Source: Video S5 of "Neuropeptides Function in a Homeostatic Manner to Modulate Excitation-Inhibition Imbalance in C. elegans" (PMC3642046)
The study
The authors use worms with a gain-of-function mutation in ACR-2, a nicotinic acetylcholine receptor subunit of the cholinergic motor neurons. Earlier work showed that this mutation, acr-2(gf), disturbs the balance of excitation and inhibition in the locomotor circuit and causes spontaneous convulsions. They test whether neuropeptides affect this behaviour.

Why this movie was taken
It shows the locomotion of adult flp-1(lf); flp-18(lf) acr-2(gf) triple mutants, which carry acr-2(gf) and lack two genes encoding FMRFamide-like neuropeptides. There is one greyscale transmitted-light view, with no fluorescent marker, no label and no drug treatment mentioned. For scoring, young adults on NGM agar plates seeded with bacteria were recorded for 90 s at 5 frames per second, and a convulsion was defined as a visible shortening of the body. The roughly 450 distinct frames fit that protocol, but the timing of this file is not stated. No clock or scale bar is seen in the two frames supplied.

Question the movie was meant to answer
How do adults of this genotype move, and does their body length or posture change over time?

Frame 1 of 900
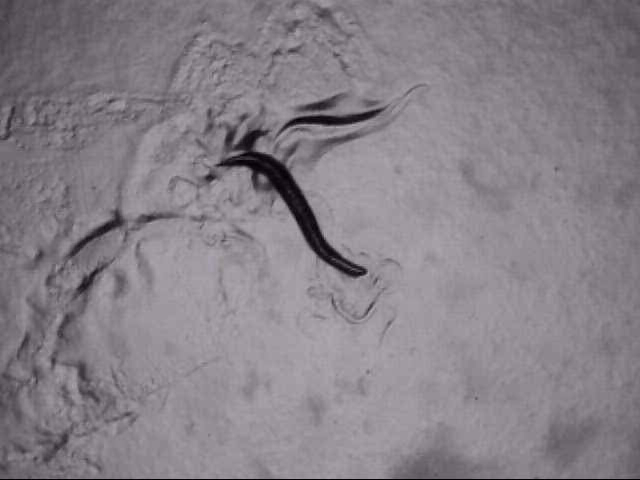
The locomotor circuit of this adult drives body-wall muscle running in dorsal and ventral bands beneath an elastic cuticle. In wild-type worms, cholinergic motor neurons contract one side while also exciting GABA neurons that relax the opposite side, so bends alternate and travel along the body at nearly constant length. Here acr-2(gf) makes a nicotinic receptor on the cholinergic motor neurons overactive. Earlier work links this to excess excitation and weakened inhibition; if dorsal and ventral muscles then contract together, the hydrostatic body shortens instead of bending, which is the scored convulsion. The worm also lacks FLP-1 and FLP-18, FMRFamide-like peptides that can act through receptors on neurons or muscle to adjust circuit activity over longer times than fast synapses. The movie asks how the circuit behaves without them.

At this moment the worm holds a shallow S, its opposite bends showing that contraction is unequal between the two sides along the body rather than equal everywhere. The blunt end is probably the head and the tapered end the tail. Curved tracks in the bacteria near the blunt end suggest earlier movement there, by this worm or another. A single posture cannot reveal crawling direction or shortening, so this length serves as a provisional reference, not necessarily a relaxed one.

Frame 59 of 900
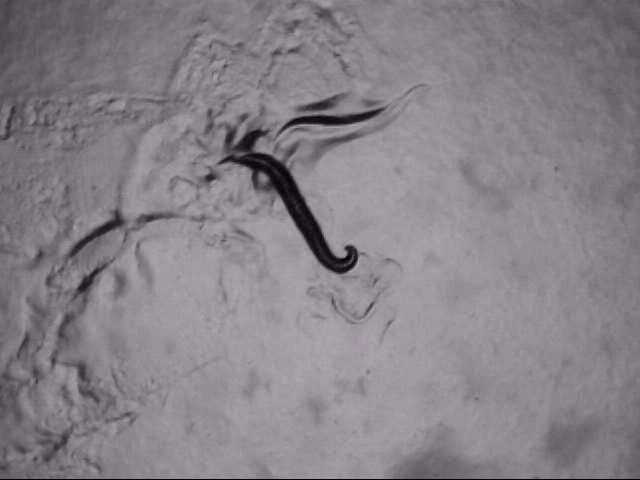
The worm shortens and recovers, probably a convulsion, before its head curls. Within about 2 s both ends draw inward although the head is still only slightly bent, and the body loses roughly 8% of its length along the midline while the trunk thickens a little. With so little curling, bending cannot hide that loss, so dorsal and ventral muscles most likely contract together. The tail and most of the lost length then return over about 2 s.

Head and neck muscle on one side meanwhile contracts harder than its opponent, and a shallow bend becomes a tight hook that eases midway and tightens again. The blunt end's active swing supports its being the head. As the hook tightens at the end, the trunk starts to slide forward by about 5% of body length and the tail follows, so the worm does produce some thrust. Head muscles are largely driven from the nerve ring, whereas ACR-2 acts in ventral cord motor neurons (PMC2787625), so head bending can probably continue while the trunk circuit misfires.

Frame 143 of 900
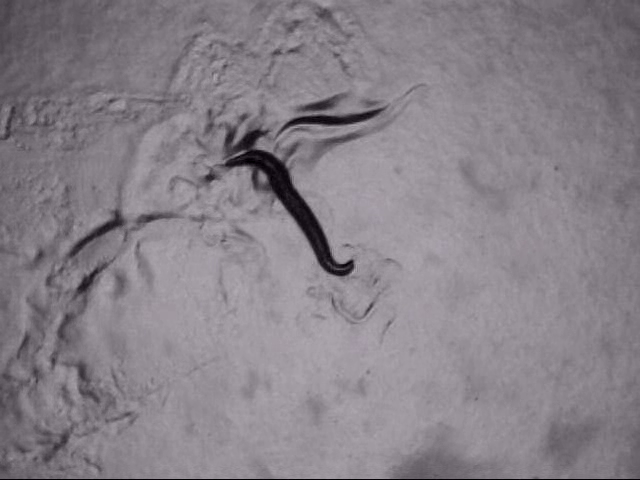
The worm slides forward into its own head coil, with a second probable shortening, and then slides back. Markings along the whole trunk move headward by about another 5% of body length and the head curls into a spiral as the body passes through the neck bend, which stays nearly fixed on the agar. Much of the tail's inward movement is therefore forward drive, probably from B-type motor neurons. The tail nevertheless comes in about twice as far as the midbody advances, so its own region probably also shortens through dorsal and ventral co-contraction; the tight coil makes that estimate rough.

As the coil opens and the head reaches outward, the trunk slips back by nearly half of the whole advance and most of the length returns. The head tip then briefly bends the opposite way. Finally the head hooks again while the trunk and tail slide backward by about 5% of body length, head and tail moving the same way, as in a reversal. So shortening can still occur without FLP-1 and FLP-18; other work reports that losing both enhances the acr-2(gf) motor defects (PMC7272019), but this movie alone cannot show that.

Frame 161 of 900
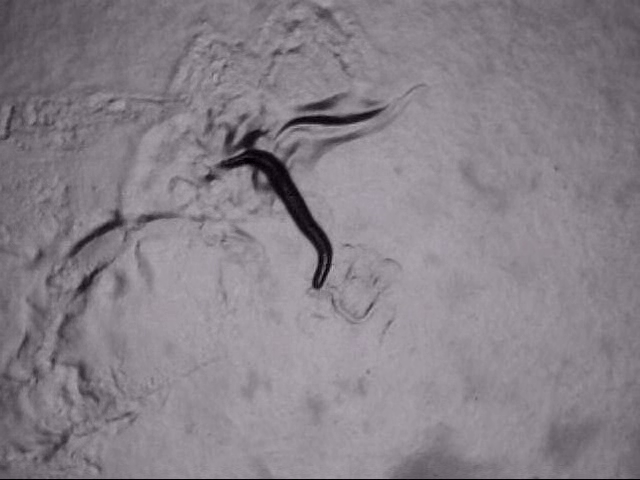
The worm swings its head from one side to the other: the muscle that held the hook relaxes while the opposing head and neck muscle takes over. The hook opens, the head passes through nearly straight, and the neck then bends increasingly the opposite way. Antagonistic head muscles can therefore still alternate in this animal. In other work, head motor neurons such as the SMD and RMD classes drive this kind of switching, with GABA-releasing RME neurons limiting the bends; which of them act here cannot be seen.

The new bend reaches the neck, but the midbody hardly moves and the posterior bend stays in place. The tail slides back only slightly, mostly early on, so the worm does not crawl. It also shows no clear shortening or thickening, which suggests a quiet spell between convulsions. The trunk circuit probably fails to relay the head's bends backward, though the worm could also simply be pausing to explore with its head.

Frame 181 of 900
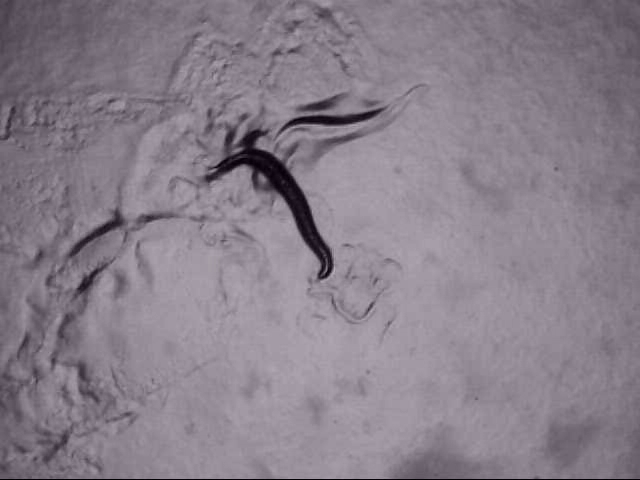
The worm now backs up slightly, and its length changes little overall. The neck muscle that took over in the last swing first tightens its bend, which draws the head in. The tail then slides farther back and its bend deepens, while the head stays withdrawn and its bend softens a little. Because the tail's advance roughly matches the head's retreat, this looks like a small backward slide and not a sustained convulsion. A weak shortening during the early head withdrawal cannot be excluded, since the neck bend hides part of the length.

In other work, A-type cholinergic motor neurons drive reversal, with bends starting at the tail and travelling headward. The deepening tail bend could be the start of such a wave, but it does not pass clearly through the trunk. The circuit can therefore still produce some unequal, directional force here, but too little for real crawling. Disturbed inhibition may limit it, or this may just be a hesitant reversal.

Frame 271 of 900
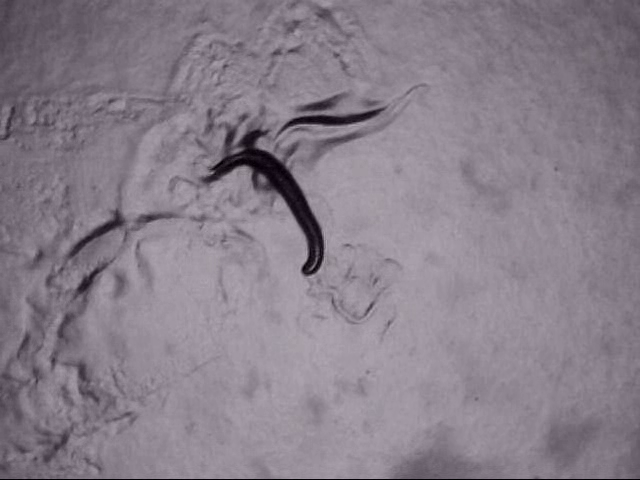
The head and neck muscles repeatedly bend and release while the trunk holds its posture. The existing bend relaxes until the head is nearly straight, returns as a deeper hook, opens again, and then rebuilds more gradually to the present hook. Each bend forms on the same side, so muscle on that side contracts and lets go without the opposing muscle clearly taking over. This differs from the earlier side-to-side swing and may reflect a bias in head motor drive, or simply local foraging.

The bends reach the neck but do not travel down the body, and the tail stays almost fixed with its bend intact. The backward slide therefore did not develop into a reversal, which favours a hesitant or failed one. The neck looks slightly thicker when hooked, so a weak local co-contraction is possible, but the tail is not drawn inward as in the earlier clear shortening. This is probably another interval between convulsions, with the head circuit active and the trunk largely held in place.

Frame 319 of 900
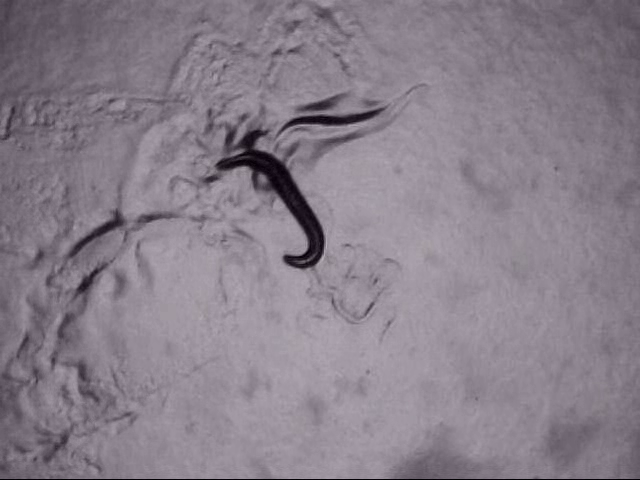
The head bend passes into the neck as the worm begins a small forward advance, after a mild shortening of the front. The muscle holding the previous hook first lets go and the head reaches out until it is nearly straight. The head then draws back while the tail stays where it was and the body loses about 3-4% of its length, so weak dorsal and ventral co-contraction, mainly toward the front, is likely.

The same side then bends the head into a deep hook. Trunk and tail move forward by about 3% of body length while the curve stays almost fixed on the agar, so it comes to occupy a more posterior part of the neck, and the tail separates from a dark patch in the bacteria that was there before the tail reached it.

In other work, B-type cholinergic motor neurons carry such bends backward, partly by sensing curvature of the segment ahead. Some of that relay probably works here, which tempers my earlier idea that it fails, although the wave has not crossed the midbody.

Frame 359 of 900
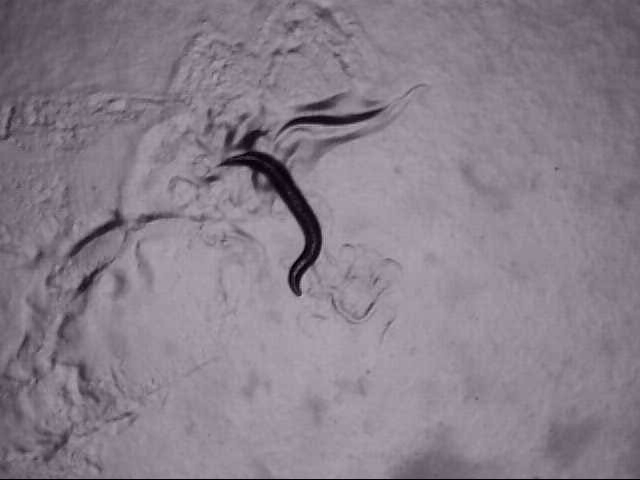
The head muscles switch sides again while the small forward advance goes on. The muscle holding the hook lets go quickly, the head swings outward, and the opposing muscle then slowly bends the head tip the other way. The neck keeps its older bend, so the front now forms a small S, with a new head bend ahead of an opposite neck bend. This phase difference is what forward undulation needs, and it weakens my earlier suggestion that head drive is biased to one side.

Trunk and tail creep forward by about another 3% of body length, as far as in the last interval, so the advance has continued, slowly and without a visible wave through the midbody. The older bend softens but stays in the neck, and the posterior bend is largely unchanged. Probably the head rhythm works and the relay reaches the neck but weakens in the trunk, although a voluntary slow-down would look similar.

The head gains more than the tail gives up, so the body lengthens by about 4-5% and recovers what it had lost to the mild co-contraction. There is no sign of a convulsion here.

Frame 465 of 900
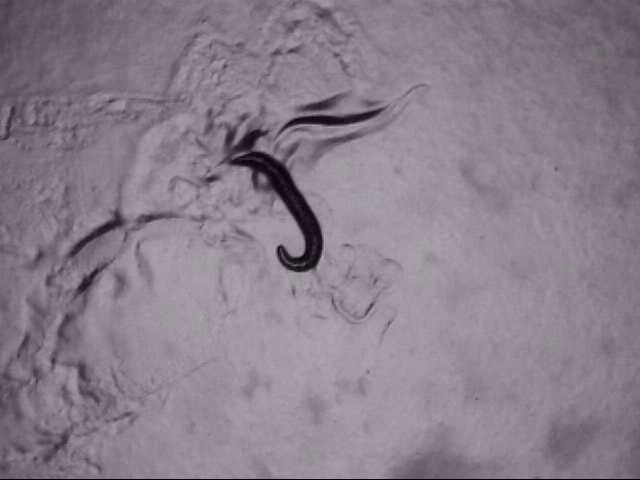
The trunk shortens twice here, first clearly and then less certainly, while the head keeps switching sides. The head first straightens and reaches out; then over about 3 s both ends draw inward, the body loses about 9% of its length and the trunk thickens slightly, although the midbody curve hardly changes. With the head still nearly straight, curling cannot explain this, so dorsal and ventral muscles probably contract together. The head tip bends back into the small S, then extends again as the tail returns and about two-thirds of the lost length is regained.

The opposing muscle then takes over, and a hook forms quickly and tightens. As it forms the body shortens again by about 5% and the tail edges inward. The hook hides some length, and part of the tail's movement is a small forward slide, so this second episode is the weaker evidence for a convulsion. The resemblance of the first to the shortening at the start of the movie suggests recurrent bouts, as expected of acr-2(gf) over-excitation. Recovery of length between them shows that the contraction is transient, not a fixed paralysis.

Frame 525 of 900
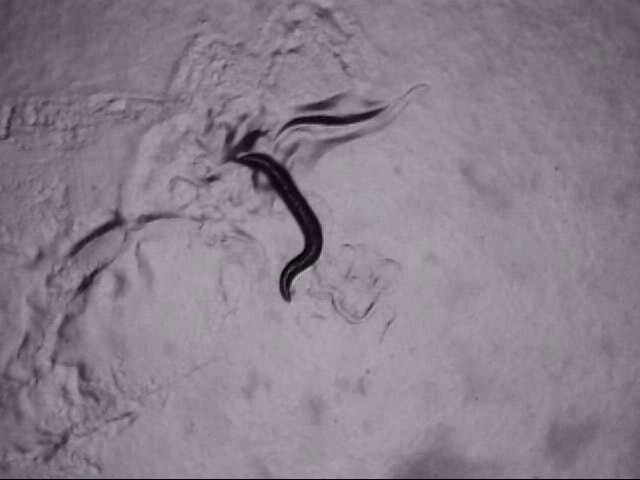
The trunk contraction lingers, lets go, and the worm then slides forward as its head muscles switch sides. While the hook is held, the tail edges a little farther inward and the head side shortens slightly, so the peak comes just after the last note. The hooked side then lets go, the head swings open, and trunk and tail slip back outward by about 3% of body length. Re-extension at both ends fits release of dorsal and ventral co-contraction.

The opposing muscle then bends the head tip the other way while the neck keeps its older bend, rebuilding the small S. At the same time markings along the trunk move headward by about 6% of body length, the tail is drawn in and the head reaches outward. Both ends moving headward means real propulsion, one of the larger forward slides so far, probably with B-type drive and the head's alternation working together. The head also gains more than the trunk advances, so the body lengthens as the contraction ends. Still no bend crosses the midbody; the body moves through bends that stay nearly fixed on the agar.

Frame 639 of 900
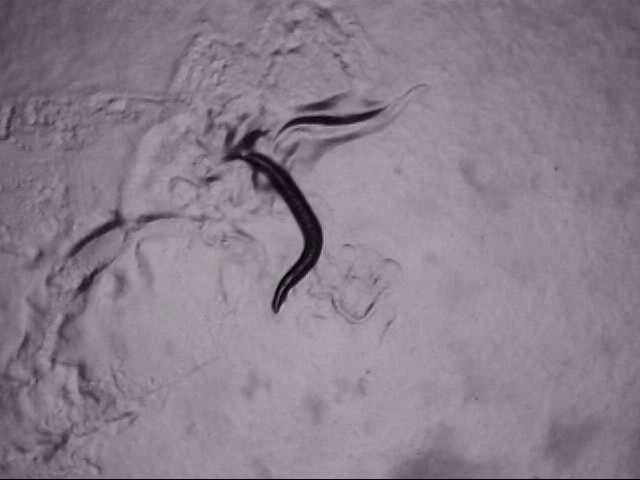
The trunk shortens briefly once more, and then the worm makes a small forward slide. The head first straightens out of the small S; then head and tail both draw inward while the midbody curve stays in place. With so little curling to hide length, opposite movement of the two ends again favours dorsal and ventral co-contraction, probably another mild convulsion. The tail soon re-extends as the head swings into a smooth bend that continues the neck's curve, which it holds almost unchanged for a while.

The opposing head muscle then takes over, rebuilding the small S, and the head reaches farther out as the neck curve opens. The tail moves inward at the same time, but now the head advances and the trunk does not thicken, so this looks more like weak propulsion than shortening. B-type motor neurons may be relaying some drive backward, yet no full wave crosses the midbody. Convulsions therefore remain brief and recurrent, separated by near-stationary head bending.

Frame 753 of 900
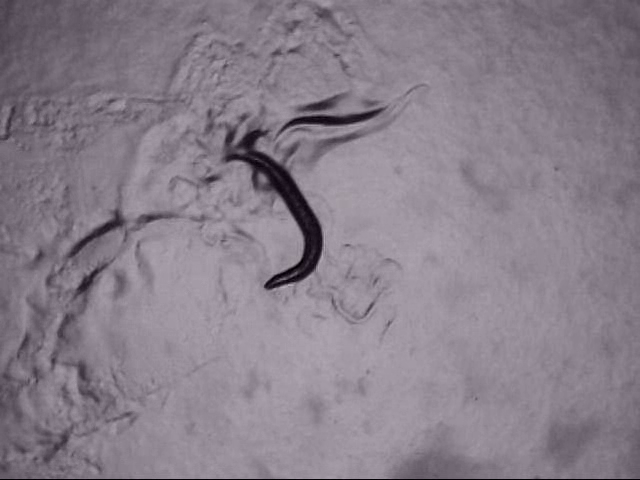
The trunk shortens again, probably a convulsion, and the worm then gives back part of its recent forward slide. After a nearly still spell with the body at its most extended, the small S straightens and the head draws straight back within about 2 s. The part ahead of the midbody loses over a tenth of its length while the posterior half moves slightly headward and the trunk thickens a little. Both ends again converge with little curling to hide length, which favours dorsal and ventral co-contraction; the tail tip lies against dark material, so the whole-body loss cannot be read exactly.

The contraction then releases: the head reaches out again, and the trunk slips backward by about 3% of body length before coming to rest. Elastic re-extension or a slight A-type backward drive could explain this. Only afterwards does the neck muscle contract on its already bent side, forming a hook, and the head tip begins to swing the other way while the neck keeps its curve. The midbody curve barely moves, so neither direction of bending gains control of the trunk and the worm remains near-stationary.

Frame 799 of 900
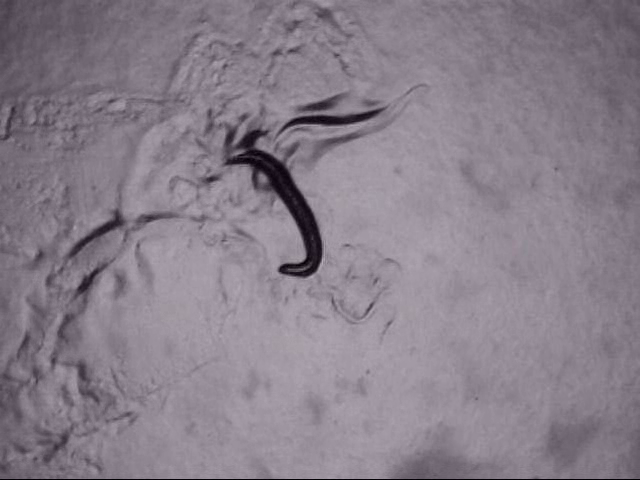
The worm pulls its head back in two steps: first a mild trunk shortening with recovery, then the start of a backward drive. The muscle on the inside of the neck curve contracts harder, the head hooks and withdraws, and the posterior half moves slightly headward at first. The body loses about 5% of its length, so weak dorsal and ventral co-contraction is probable, though the hook hides part of it. The trunk then slips backward by about 3-4% of body length as the front lengthens again.

The opposing side next takes over briefly, tipping the head the other way into the small S. Finally the inner side wins again, and the head draws in farther behind a tight neck bend. This time markings along the trunk move tailward together, the visible tail pushes outward and its bend deepens, which fits backward drive, probably A-type, more than co-contraction.

The shortening is smaller than the earlier clear ones and seems to follow the same course of brief contraction and release. No wave crosses the midbody.

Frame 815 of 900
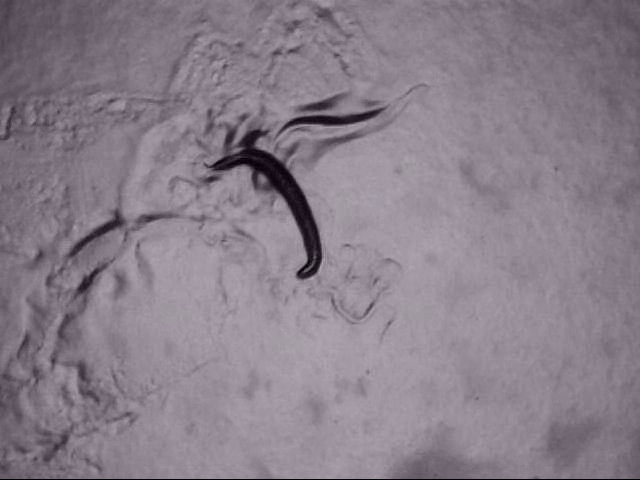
The worm makes its fastest backward slide so far, by about 7% of body length in under 2 s. The head is drawn steadily around the tight neck bend, so the hook becomes shorter, while the tail pushes outward by a similar distance and its thin, whip-like tip comes into view. Because one end gains about what the other gives up, body length is roughly kept, which argues against a convulsion.

Both main bends stay nearly fixed on the agar as the body moves through them. The tail bend therefore comes to lie farther forward along the body, as expected for reversal, and the trunk joins it in a smoother curve. A-type cholinergic motor neurons are probably driving this, with enough dorsal-ventral asymmetry left to produce thrust. Relaxation of the tail may add a little to its reach.

The slide continues the last step of the previous withdrawal. It is still short, and no full body wave is visible.

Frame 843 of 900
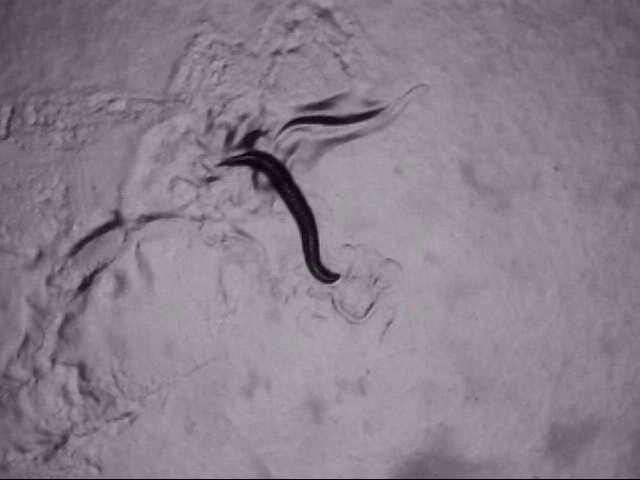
The backward slide ends, and the worm carries its head and neck across to the opposite side. The muscle holding the tight hook lets go, the head passes through straight early on, and the opposing muscle then steadily builds a bend the other way. Unlike the head-tip switches that made the small S, this reversal of curvature includes the neck. The front now bends opposite to the posterior curve, giving a smooth S along the whole body.

Late in the swing the tail draws inward, undoing part of the recent retreat. The trunk does not clearly thicken and the head extends only a little, so drive has probably shifted from A-type back toward B-type motor neurons, with a small forward slide. A mild shortening from dorsal and ventral co-contraction could also pull in the tail and cannot be excluded. Either way, the reversal was brief. The antagonistic muscles still alternate well at the front, but no bend has yet crossed the midbody.

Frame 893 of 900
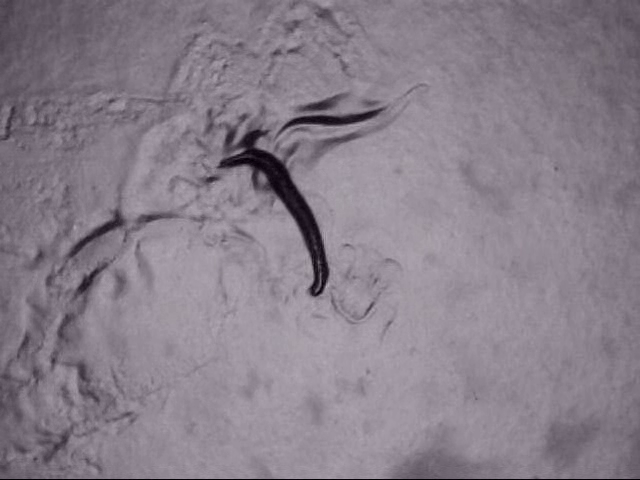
The worm shortens once more, probably a convulsion, and its head and neck muscles then switch sides. While the hook from the last swing is held and tightens slightly, the tail and trunk are drawn headward but the head does not advance, and then withdraws. The body loses about 5% of its length, which fits brief dorsal and ventral co-contraction. The hook opens quickly only as this ends: the tail and trunk move back outward by 4-5% of body length, the head extends, and within about 2 s the body is longer than before the episode. The full return of length makes this more than a slide, although the hook hides some length at the peak.

Late on, the opposing muscle curls the head tip the other way, and the body becomes one broad arc bent mostly to one side. The neck bend that had made the smooth S fades where it formed instead of moving into the midbody. That supports a weak relay along the trunk, probably from disturbed motor-neuron balance, though a pause remains possible. As the movie nears its end, the worm has barely travelled, despite active head bending.

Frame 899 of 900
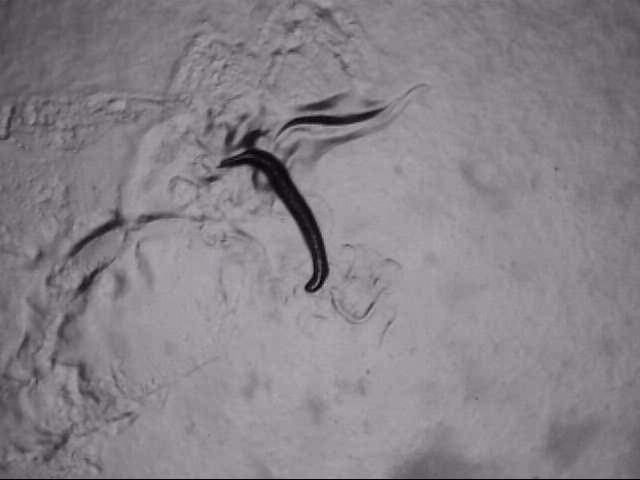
The muscle that won the last head switch keeps contracting, so the head tip curls a little farther toward the inside of the body's broad arc. The curl builds gradually, while the trunk keeps its width and the tail stays in place. The slight retreat of the head end is explained by the curl itself, so there is no sign of co-contraction here, and the worm ends the movie in an interval between shortenings.

The bend is still confined to the head and has not spread into the midbody. Across the recording, this animal kept alternating its head muscles and made small slides both ways, but no full wave crossed the trunk. Its brief shortenings, the clearest probably convulsions, were followed by recovery. This fits an excitation-inhibition imbalance from acr-2(gf) that persists without FLP-1 and FLP-18; whether losing these peptides worsens it needs comparison with acr-2(gf) alone and counts from many animals.

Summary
Body-wall muscle bends the worm when one side contracts while the other relaxes; if dorsal and ventral muscles contract together, the body shortens. acr-2(gf) over-excites the cholinergic motor neurons and silences GABA neurons (PMC2787625), favouring the second outcome. If the 900 frames span the 90 s protocol, ten frames last about 1 s; this timing is an assumption.

The worm shortens by roughly 8% and recovers within the first 4 s (lowest near frame 21). It then slides forward into a tight head coil (47–87, ~5–9 s), probably with some shortening of the tail region, and slides back by about a tenth of its length (129–181). After a quiet spell of head bending and a mild shortening near 297, it creeps forward (295–359). Further shortenings follow near 403 (~40 s), 455–479, 565, 691, 770 and 859 (~86 s), each followed by at least partial recovery. Between them come a forward slide (491–525) and a fast backward slide (793–815). Head bending continues to the end.

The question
The movie answers this fairly well for one animal. It stays almost in place: its tail ends close to its starting position (frames 1 and 899), although the head repeatedly hooks, straightens and switches sides. Slides of up to a tenth of body length largely cancel, and no full wave crosses the midbody. Body length along the midline falls briefly and recovers several times. The clearest cases lose about 7–9%, with both ends converging on a nearly straight head (frames 21, 403, 565; 691 looks alike, but its tail tip is hidden). Those near 85, 297, 455–479, 770 and 859 are smaller or partly hidden by curling. The companion acr-2(gf) animal also stays in place, but it lies folded, so lengths cannot be compared. Other work reports that losing both peptides enhances acr-2(gf) motor defects (PMC7272019); these single animals cannot show that.

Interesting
1. Head bending continues while the trunk hardly bends. Head circuits may be spared while ventral cord relay is weak. The dissociation is clear; its cause is uncertain, since a pause could look similar. Calcium imaging of head and B-type motor neurons, with curvature maps in controls, would test this.

2. From frame 403 on, shortenings recur roughly every 6–13 s, with the head straight or hooked, so a tight head bend is not required. Trunk motor neurons may fire in bouts separated by a recovery period that the missing peptides would normally alter. The recurrence is fairly clear; the mechanism is a guess. Imaging ventral cord neurons in many animals, with and without each peptide gene, would test whether the interval changes.

3. Forward and backward slides are short and largely cancel (47–87 against 129–181; 491–525 against 793–815). A- and B-type drives may compete without either winning, or the animal may simply dwell on food. After most of the clear shortenings (21, 565, 691, 859) the trunk also slips backward as it re-extends, so some retreat may be elastic recoil, not reversal drive. Imaging both neuron classes, on and off food, and silencing each would separate these.

